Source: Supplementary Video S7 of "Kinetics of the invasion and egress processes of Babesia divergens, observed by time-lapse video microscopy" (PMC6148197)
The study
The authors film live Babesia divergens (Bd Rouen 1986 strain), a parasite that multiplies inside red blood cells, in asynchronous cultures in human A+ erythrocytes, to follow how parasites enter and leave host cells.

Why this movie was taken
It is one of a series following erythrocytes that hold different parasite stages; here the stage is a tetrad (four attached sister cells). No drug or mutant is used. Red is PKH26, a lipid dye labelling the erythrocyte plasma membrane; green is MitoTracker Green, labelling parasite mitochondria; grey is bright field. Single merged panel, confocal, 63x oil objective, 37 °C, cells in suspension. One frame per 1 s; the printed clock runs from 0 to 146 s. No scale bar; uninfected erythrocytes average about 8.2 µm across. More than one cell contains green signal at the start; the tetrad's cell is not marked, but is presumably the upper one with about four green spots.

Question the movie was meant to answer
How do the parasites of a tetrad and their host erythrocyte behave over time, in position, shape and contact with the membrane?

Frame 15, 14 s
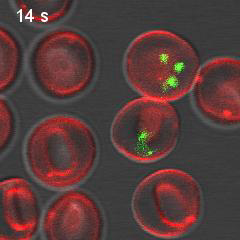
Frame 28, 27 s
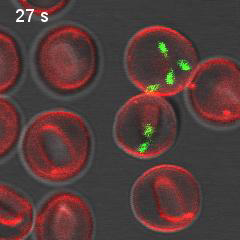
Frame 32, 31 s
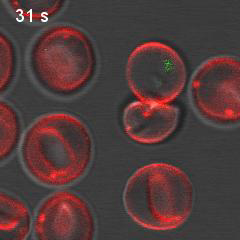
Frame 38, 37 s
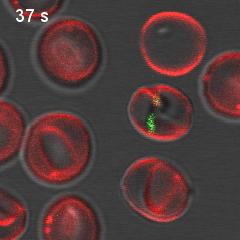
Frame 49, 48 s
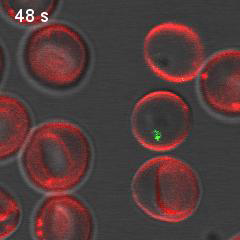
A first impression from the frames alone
A sister passes directly from its host into the touching erythrocyte, with no visible free stage. Seen: a mitochondrion lies at the host rim facing the neighbour at 26-27 s, between the two cells at 28 s, and under the neighbour's collapsed, PKH26-rich membrane at 29 s. The neighbour's own two signals are still in place at 29 s. A second signal seems to follow at 32-34 s. Known: apicomplexan merozoites usually leave, attach, reorient and then enter. Inference: egress and invasion can run as one continuous motility event through a contact between cells, which would hide the parasite from antibody and complement.

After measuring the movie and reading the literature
Escaping Babesia dents neighbouring red cell; entry unproven
In two of three filmed exits beside a neighbouring red cell, a Babesia parasite went straight from its host into a deep dent in that neighbour within about a second, but one of the two parasites was seen to back out again, so the picture does not prove entry.

When a Babesia tetrad breaks up, do its sisters step directly into a touching red cell? The claim needs proof that the parasite became enclosed. That cannot be had from one focal plane, and the nearest available test, a similar event followed to its end, came out against it.

The description itself is right. In S7 one mitochondrial spot lies at the host's rim at 26 s, straddles the two rims at 28 s and at 29 s is about 2 um further on, within the neighbour's outline under a bright, collapsed membrane. The neighbour's own two signals are still in place. Another spot reaches the contact at 32 s, and at 40 s, with the cells apart, three green spots lie in the neighbour's outline. No free interval is visible at 1 s sampling.

Being under folded membrane is not being inside. In S8 a merozoite leaves its host facing an adjacent uninfected cell. One frame later it lies yellow in a bright collapsed fold of that cell, with a membrane tether; by 13.6 s it is outside and swims off, while the cell recovers its form and keeps its density. In S6 a merozoite exits beside a touching infected cell and makes no fold there. So an immediate fold was seen in 2 of 3 such exits, and completed transfer was shown in none.

In S7 the folded signal disappears at about 45 s, the cell rounds up, and two bodies appear outside it. Their passage out was not filmed, so failure to enter is inference. Several facts go the other way: folded signals recur for about 16 s rather than 3 s, they are intermittent, the outside bodies could belong to either cell, and a third grey body is seen near the two residents later. Entry stays possible, at about 12%. Against it, this cell was already infected, and the authors report no invasion of parasitised cells; their completed invasions took at least 38 s.

The neighbour later becomes a ghost, its density deficit falling from about 6-9 to about 1 grey level, mainly at 46-54 s. The S8 cell does not. Failed invasion and incomplete egress of its own pair would both explain this.

The paper prints these frames in Fig. 4b as release from one side and describes reversible deep depressions. B. bovis merozoites that detach without invading also pull the membrane. What is left is the timing alone: attack can begin within a frame of exit. Shielding from antibody or complement was not tested.

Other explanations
1. True direct transfer (about 12%). For: three green spots in the neighbour at frame 41; folded signals for about 16 s; possible third body later. Against: S8 reverses; signal lost at frame 46; two bodies outside; the authors never saw invasion of a parasitised cell, and this cell was parasitised.
2. The neighbour's own egress makes or helps the fold (about 10%, may combine with the best reading). For: it held two moving parasites; inward depression is the paper's egress sign; it later becomes a ghost. Against: the fold begins at the contact in the second of the exit; two signals remain in it to about 140 s; density falls mainly at 46-54 s.
3. Projection, parasite above or below the neighbour (about 5%). For: single plane. Against: the red collapse and the bright-field notch coincide with it.
4. Compression or colour bleed: colour is blocky around green spots, but spots are 100-200 px and track consistently. Rejected.
Later density loss: lysis after a failed attack, or incomplete egress of the resident pair; not separable with one case.

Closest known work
Nearest: PMC3323635 (opened, word search; Babesia bovis time-lapse in membrane-dyed red cells). Same: a merozoite that detaches without invading visibly pulls the red cell membrane. Differs: other species, gliding merozoites; no attack directly on exit in the passages read.
PMC6148197 (opened; source): same frames, shown as egress; reversible deep depression by free merozoites. Differs: does not say that the exiting merozoite goes at once into the adjacent cell.
PMC10002801 (opened, word search): B. divergens egress; one Methods passage on heparin against reinvasion, nothing on transfer.
PMC7565898 (opened, word search): B. divergens life cycle; no match.
PMC7723409 (not opened, abstract only): Plasmodium SUB2 loss gives abortive invasion with rapid red cell lysis; a possible parallel to the neighbour's density loss.
Left as new: only the timing, a fold in the adjacent cell within one frame of exit, in 2 of 3 such exits.

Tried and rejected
Counting parasites to decide entry: six at the start (four plus two); after frame 50 one in the upper cell, two outside and two, perhaps three, in the neighbour. Out-of-focus bodies leave this ambiguous. Circle fits failed for the upper cell from frame 35 (radius at its limit) and for the neighbour at frames 32-34; those values are not used. The lower-left cell struck from about 69 s also deforms and carries two signals, but their origin cannot be traced and its bright-field values were too variable (52-64) for a lysis claim. Red interior signal was not used for haemoglobin because it depends on focus and membrane shape.

